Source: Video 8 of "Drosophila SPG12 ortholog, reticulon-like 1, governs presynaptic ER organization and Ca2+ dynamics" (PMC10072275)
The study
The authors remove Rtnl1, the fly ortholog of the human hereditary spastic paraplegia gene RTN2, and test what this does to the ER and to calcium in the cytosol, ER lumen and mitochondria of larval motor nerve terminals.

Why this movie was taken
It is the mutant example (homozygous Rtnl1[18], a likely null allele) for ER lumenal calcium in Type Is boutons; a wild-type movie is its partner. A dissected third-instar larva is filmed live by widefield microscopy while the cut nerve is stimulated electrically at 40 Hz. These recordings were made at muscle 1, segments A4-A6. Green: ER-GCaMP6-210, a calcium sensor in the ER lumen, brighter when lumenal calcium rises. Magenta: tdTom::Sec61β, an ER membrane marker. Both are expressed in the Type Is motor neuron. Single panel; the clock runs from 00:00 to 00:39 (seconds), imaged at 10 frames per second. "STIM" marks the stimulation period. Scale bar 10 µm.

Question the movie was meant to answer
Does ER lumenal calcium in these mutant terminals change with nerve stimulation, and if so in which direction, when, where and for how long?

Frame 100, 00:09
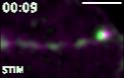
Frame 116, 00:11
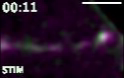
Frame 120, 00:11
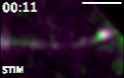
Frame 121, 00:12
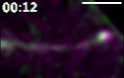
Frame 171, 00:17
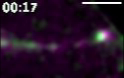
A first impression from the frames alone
Firing drains the lumenal sensor signal terminal-wide instead of filling it. Seen: during the 40 Hz train ER-GCaMP6-210 falls in every bouton (noted average about 35% below rest) while Sec61β stays near rest, so the boutons turn membrane-marker-rich at frames 115-121 and regain sensor signal over the next seconds. Known: ryanodine/IP3 receptors can release ER calcium and SERCA reloads it; the usual response reported with this sensor is a delayed rise, with sharp falls in a minority of nerves. Inference: without Rtnl1, evoked release may be unmasked because uptake is too weak to hide it, or because less ER or altered ER-plasma membrane contacts change the release/uptake balance. Loss of filling alone would give a flat trace, so a net fall is a separate phenotype. The wild-type partner was noted to dip too, by less (about 18%), so the dip may be a normal early phase that is enlarged here. Acidification dimming the sensor is the main rival.

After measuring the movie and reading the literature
Nerve firing briefly dims the ER calcium signal
During a two-second burst of firing, the calcium signal inside the endoplasmic reticulum of this one mutant fly nerve ending drops for a few seconds in all five swellings measured, but the source paper already reports this drop and finds it no larger in mutants than in normal flies for this nerve type.

First, what is missing: no movie or figure examined tests whether the sensor dims because of calcium or acid, or which channel opens. Those parts are inference.

What is seen is firm for one larva. During the 40 Hz train the ER lumenal sensor falls in 5 of 5 boutons below anything in their own baseline, to 0.44-0.74 of rest (mean 0.65, z -10.1), while the membrane marker, recorded at the same time, sags late and only to 0.92. Position and sharpness do not explain it. Half the loss returns in about 1.6 s and the strand ends at 1.09, though the small bouton stays at 0.87.

In other ER movies the dip is clear in mutant type Ib (4 of 4 regions), weak in wild-type Is (2 of 5, mean 0.87) and absent in wild-type Ib (0 of 4). Read alone, these movies would suggest a dip enlarged by losing Rtnl1. The paper's larvae say otherwise for type Is: mean minima at 40 Hz are about -0.07 in mutants and -0.09 in wild type, with no genotype effect, and most 40 Hz mutant traces are flat, with about one obvious dip. A reviewer raised the comparison; the authors described an apparent, non-significant decrease in mutant release. For type Ib the paper does report that the mutation brings the dip out, in over half of terminals.

The percentages should not be compared between movies. One Ib recording published at two contrasts gives minima of 0.75 and 0.90.

The best reading is evoked net ER calcium release, reported in type Is of both genotypes, left exposed here because later filling is missing. The first reader was right that release is visible and that loss of filling alone would not produce a fall, but the inference that it is a separate type Is mutant phenotype is not supported. Acid dimming remains possible, since firing acidifies these boutons' cytosol; against it, wild-type Ib terminals have the largest cytosolic calcium response yet show no dip in the movie.

The fall looks abrupt at frame 108, but a step fits little better than a ramp. Earlier work with this sensor had already described sharp decreases in about 10% of nerves. The event is real, ordinary for this nerve type and already in the source paper; nothing new is claimed.

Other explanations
(1) Dip enlarged or unmasked by Rtnl1 loss in type Is: about 7%. For: 5 of 5 against 2 of 5 regions, 0.65 against 0.87, one movie each. Against: Fig 6D, Fig S11A and the reply to reviewer 1, who saw a smaller mutant release; display scaling. The paper does report a higher release at 5 Hz in Is, and reports unmasking in type Ib (Fig 7D-E), which is published.
(2) Acid dimming of the sensor as a substantial contributor: about 13%. For: firing acidifies these boutons' cytosol by about 0.1 pH unit; no lumenal pH control found. Against: acid load should follow calcium entry, yet wild-type Ib, with the largest cytosolic calcium response (dF/F above 5 at 30-50 Hz against about 3 in Is and less in mutants, Fig 5D), shows no dip in V9 (0 of 4).
(3) Focus, motion or twitch: about 4%. For: abrupt onset, slight magenta sag. Against: simultaneous magenta, shift and sharpness.
(4) Compression or display alone: about 1%; it distorts size.

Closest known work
Nearest: PMC10072275 (source, opened): same dip, genotype, driver and frequency. Nothing new remains except the exact shape in this one movie. PMC7438849 (Oliva 2020, opened): same sensor and preparation; small sharp decreases in about 10% of nerves, usually at higher frequencies, then return or slow rise; differs in that Rtnl1/Reep triple mutants filled more, in Ib. PMC4282566 (opened): stimulation acidifies these boutons' cytosol, not ER. PMC7837115 (not opened, abstract): more axonal tubular ER raises neurotransmission.

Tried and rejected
Duplicate frames, drift, defocus, motion and general brightness change rejected as main causes. Saturation: about 2% of outer-bouton pixels exceed 250, which would shrink a fall. Comparing dip size between movies rejected. Step against ramp: inconclusive. Comparing onset with the mutant cytosol movie (rise about 0.1 s after its label) is weak: other larva, type Ib, 30 Hz. First motion script failed and was rerun. The earlier draft called the wild-type Is dip clear; per-region testing shows it is weak.

